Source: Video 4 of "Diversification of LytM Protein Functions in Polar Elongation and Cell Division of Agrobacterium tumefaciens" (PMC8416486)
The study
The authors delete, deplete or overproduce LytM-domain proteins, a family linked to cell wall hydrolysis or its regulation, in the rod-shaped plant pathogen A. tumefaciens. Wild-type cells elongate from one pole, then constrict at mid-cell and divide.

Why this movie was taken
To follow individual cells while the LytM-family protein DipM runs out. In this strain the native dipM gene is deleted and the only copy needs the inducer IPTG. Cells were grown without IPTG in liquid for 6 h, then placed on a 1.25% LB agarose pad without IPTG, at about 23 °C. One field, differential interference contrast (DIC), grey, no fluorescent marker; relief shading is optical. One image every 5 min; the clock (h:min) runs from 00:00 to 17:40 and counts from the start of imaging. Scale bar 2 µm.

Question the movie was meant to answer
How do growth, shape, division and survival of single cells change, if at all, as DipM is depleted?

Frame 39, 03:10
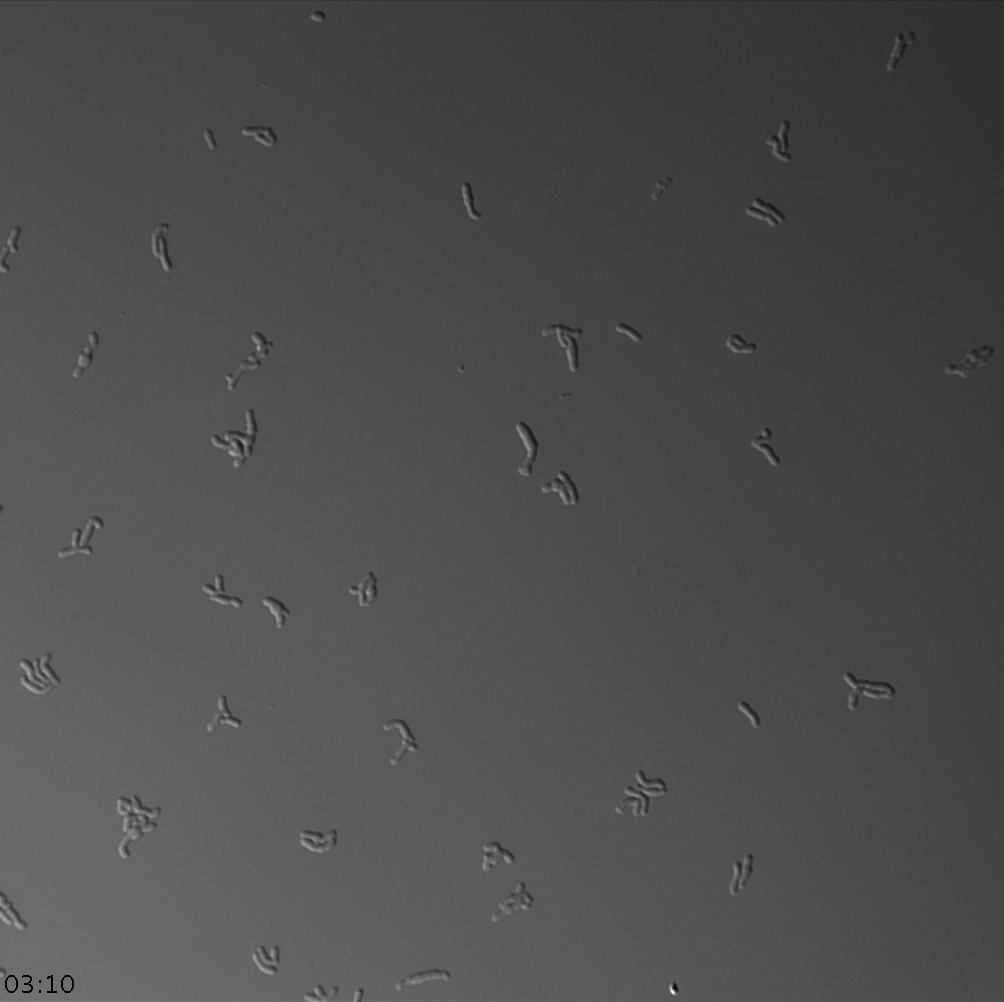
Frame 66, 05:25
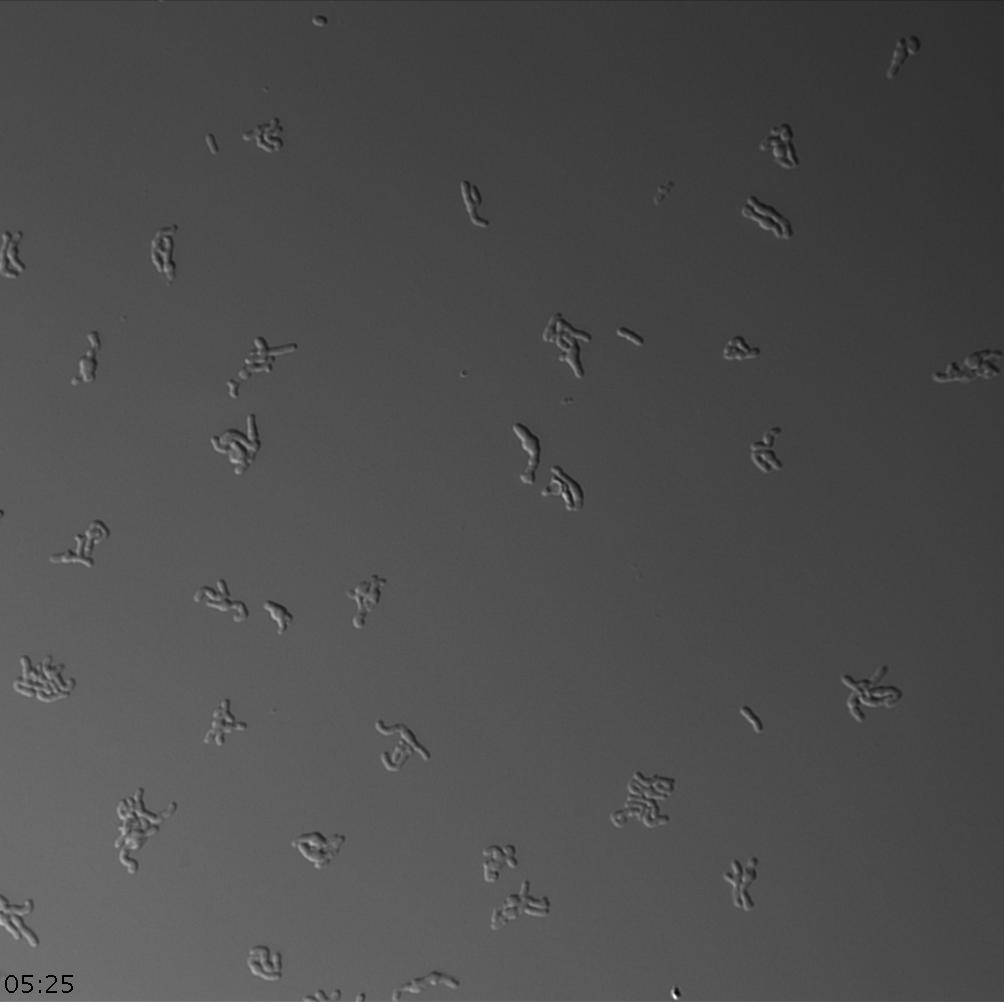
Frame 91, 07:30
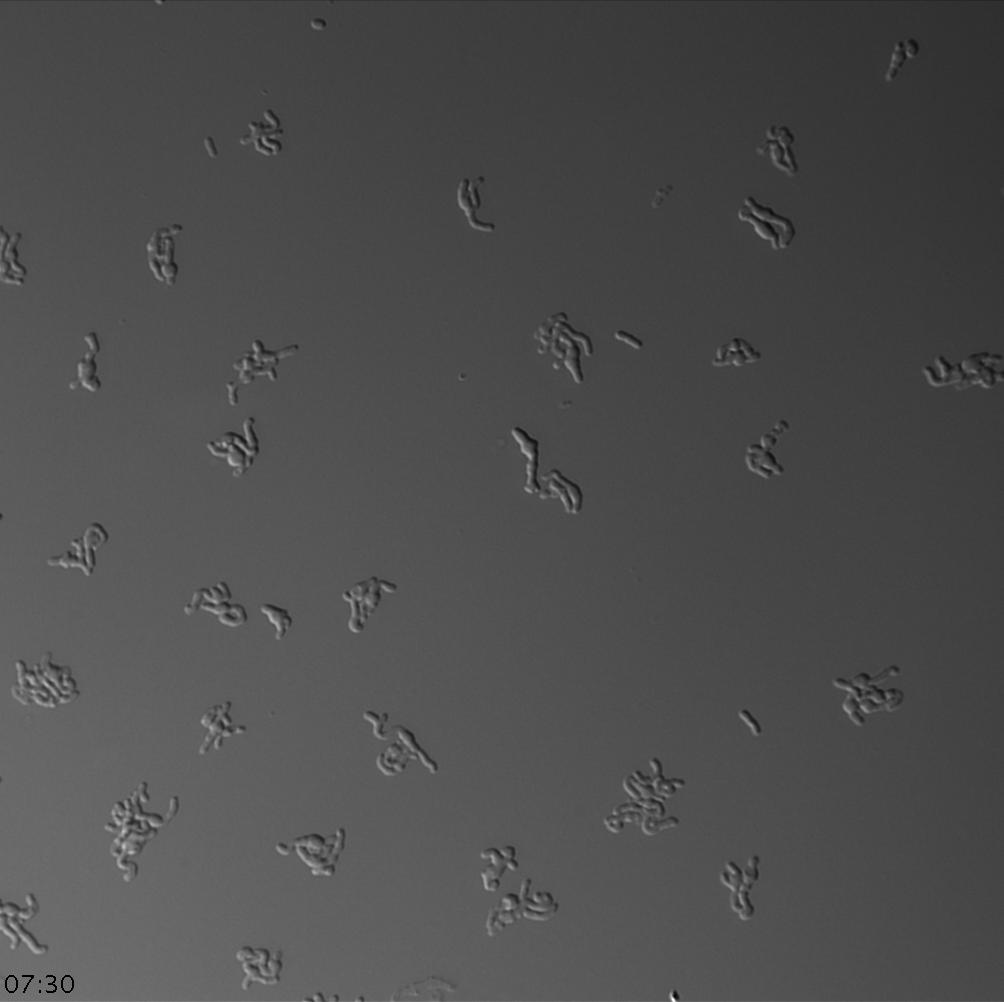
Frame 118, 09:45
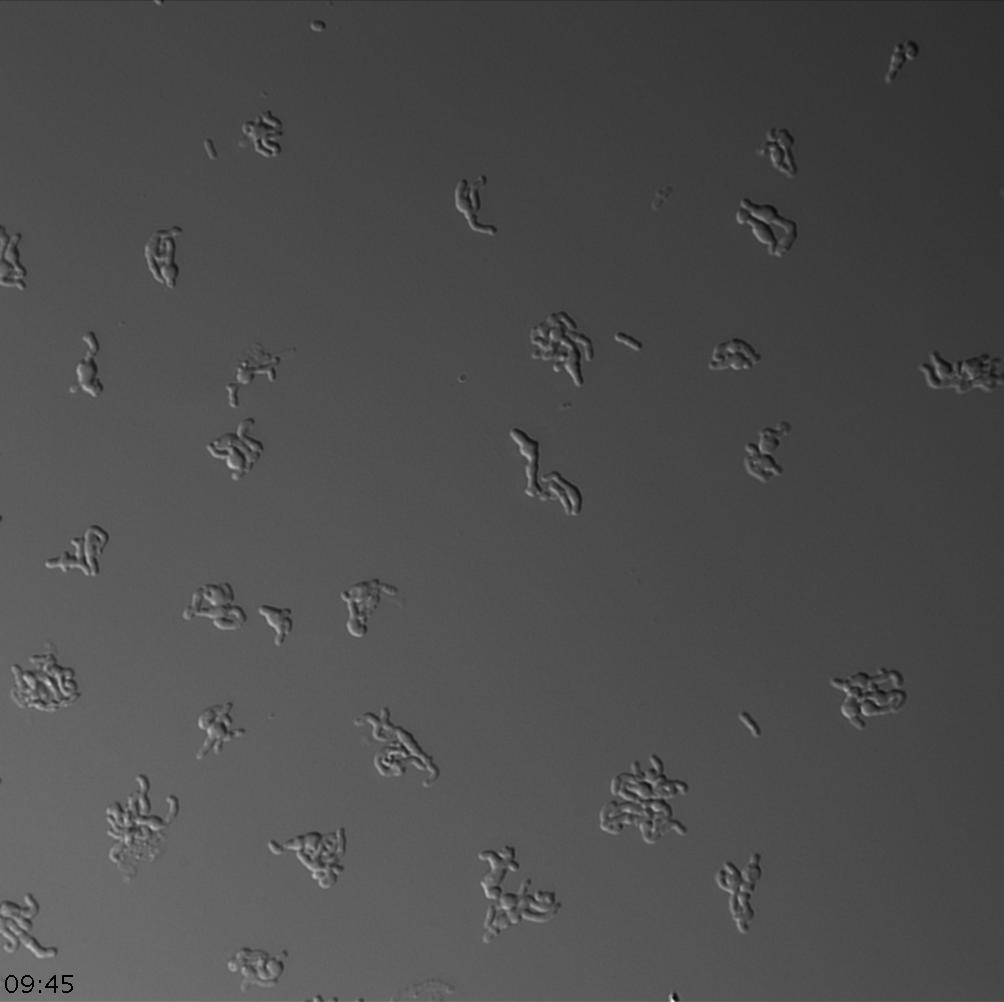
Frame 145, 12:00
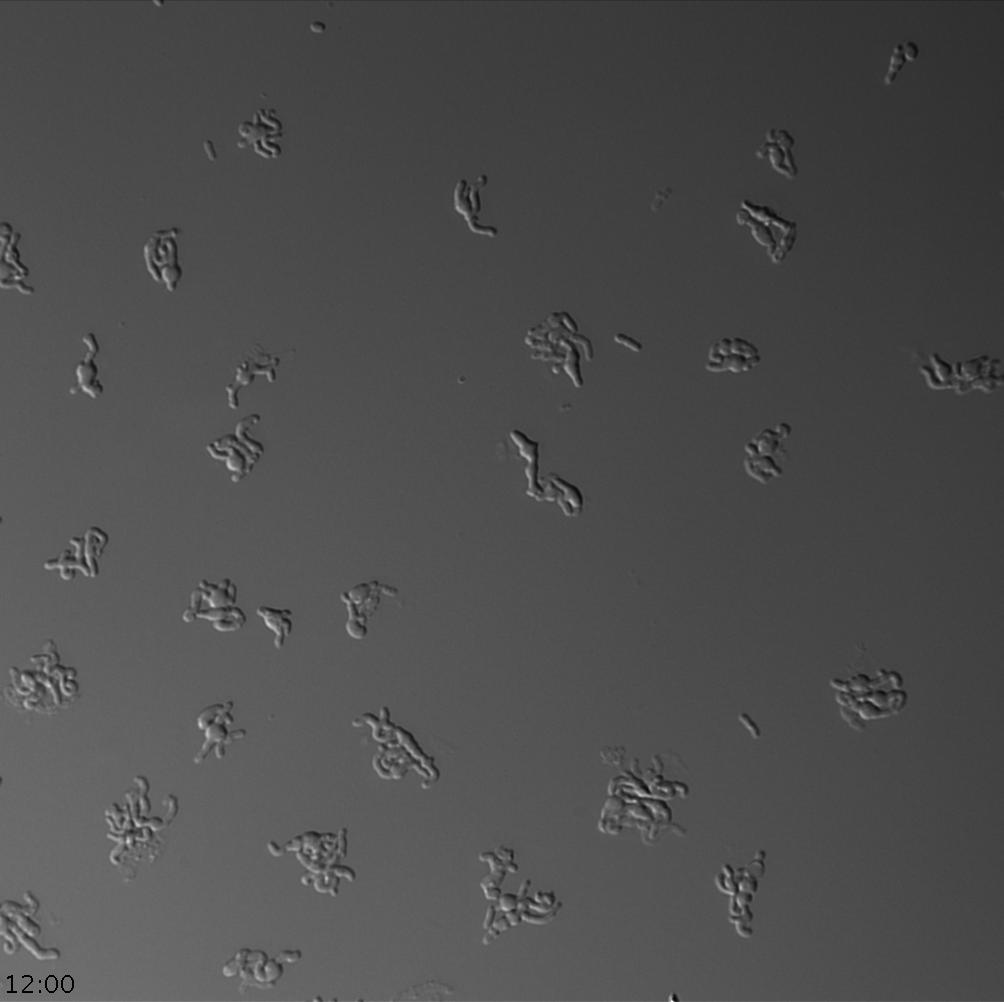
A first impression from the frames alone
A three-pointed cell keeps enlarging into one broad smooth body and never visibly lyses. Seen: a bent rod shows extra tips by about 02:30–03:10, then widens between its three tips into a smooth triangular body with one nearly straight side. It stays firm to 17:40, while a family close by sheds fragments. Inference: it may be one undivided compartment whose envelope expands between the poles and not only at them, so large size and abnormal shape alone do not cause bursting. Failed completion of septa may be the more dangerous step. It could also be several tightly pressed cells whose borders DIC hides.

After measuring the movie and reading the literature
Swollen branched cell briefly deflates, then recovers
A bacterium running out of a division protein grew for 17 hours into one broad branched body without visibly bursting, but around hour 12 its outline shrank and wrinkled for about half an hour before it smoothed out and grew on.

What could not be tested comes first: this movie has no membrane, DNA or wall label, so the number of compartments, the cause of any shrinkage and the site of wall growth remain inference.

When DipM runs out, Agrobacterium cells stop dividing properly but keep growing. The first reader picked one bent rod that becomes a large, smooth, pointed body and never bursts. That is mostly right. It gains a side tip at about frames 25-31 and broadens; its projected area rises from 4.3 to 19.5 um2 and its largest inscribed width from 1.5 to 3.6 um. No debris appears by 17:40. It ends with at least four tips, not three, and growth nearly halts between 03:45 and 06:00.

It also does not stay firm. At frames 143-148 it wrinkles and loses about 12% of its projected area, then refills by about frame 156 and grows on. Tips, arm and core shrink and regrow together. The adjacent family does not dip, so focus is an unlikely cause. But two of ten comparison objects lose 3-4% at the same time and one other family deflates then too, so a shared external pulse remains possible. Joint shrinkage is indirect support for one connected cytoplasm, in agreement with the paper's thin sections, which show no internal partitions.

Similar reversible wrinkling is clear in 3 of about 30 families here, the target included, with one more ambiguous, and occurs twice in one cell of Video 7; of ten other sites viewed in this movie, six were something else. In one clear family the total area did not fall. None was found in wild type, but that movie lasts only 7 h and my detector gave a false candidate there that scored as high as the target. No rate and no dependence on DipM can be claimed.

Widening between poles is seen; where new wall enters is not. Swollen persistent bodies are common here and in Videos 7 and 8, so size alone did not force lysis within these movies. Whether failed septa are the dangerous step cannot be tested.

The paper already describes bulging, branching, loss of width control, undivided interiors and lysis in this strain, so the survivor is a case of a reported phenotype. I did not find the deflation in its text or in a limited search; Supplementary Fig. 7 was read only as a caption. A cytoplasmic fluorescent protein with membrane and impermeant DNA dyes would show whether the cell leaks and whether its arms share one cytoplasm.

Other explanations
1. Several tightly pressed or overlapping daughters: about 0.15. For: necks, and DIC hides borders. Against: smooth core, joint shrinkage, TEM without partitions.
2. Focus or illumination artefact at frames 143-148: about 0.07. Against: adjacent family unchanged in the same frames.
3. Partly shared external pulse (drying, osmotic), to which the target is more sensitive: about 0.2. For: two of ten comparison objects lose 3-4% then, and the family at y 227 x 767 deflates at frames 142-152. Against: the adjacent family and both small rods show no comparable dip; the event at y 207 x 471 falls at frames 157-163 and those in Video 7 recur in one cell.
4. The target's lack of lysis reflects chance or few compartments at risk, not safety from lacking septa: about 0.6, compatible with the best explanation. By eye very roughly half the families show no obvious debris at the end. The automatic debris score was contaminated by optical edges, so no lysis rate is claimed.

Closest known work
Nearest opened: PMC8416486 (source): same strain and movie; reports bulging, branching, width loss, no partitions and lysis. Left as new: the single-cell measurements, the growth pause and the deflation with recovery.
PMC8546619 (opened, passages): A. tumefaciens without PBP3a/PBP3b fails to divide and swells at mid-cell before lysing; same swelling, but it ends in lysis.
Howell et al. 2019 (cited in the source; not found by search, not opened): FtsA/FtsW depletion gives asterisk-shaped cells that ultimately lyse.
PMC5686542 (abstract only): PopZ loss gives ectopic poles and minicells.
PMC10336132 (abstract only): Caulobacter DipM regulates several autolysins.
PMC8386018 (abstract only): E. coli nlpI/mlaE mutants show plasmolysis at the cell tip by electron microscopy; similar retraction, no recovery over time.

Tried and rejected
Corrected from my first draft: 'about four other families' was too many; the sites at y 207 x 753 and y 255 x 783 lie in one family. Texture-spike detector: 20 candidates, top ten plus the target viewed or sampled; apart from the target, ten sites were viewed, giving 2 clear, 2 ambiguous (y 255 x 783, y 489 x 561) and 6 that were lysis, growth or unclear. Against volume loss: in the family at y 204 x 473 texture rises (7.8 to 10.9-11.6, frames 154-162) but whole-family area does not fall (1111 to 1136 px, frames 150-162). Detector with a local area dip: main movie 4 candidates (1.45, 1.37, target 1.25, 1.22), WT 1 (1.26, ordinary growth, scoring above the target), Video 8 2 (neither clear), Video 7 12 (3 viewed, 2 of them the same cell). It is therefore a finder, not a statistic. Mask of the family at y 889 x 742 was unstable. Debris score contaminated. First control run returned nothing. Growth pause at frames 46-73 has no visible event and is unexplained. No duplicated consecutive frames.

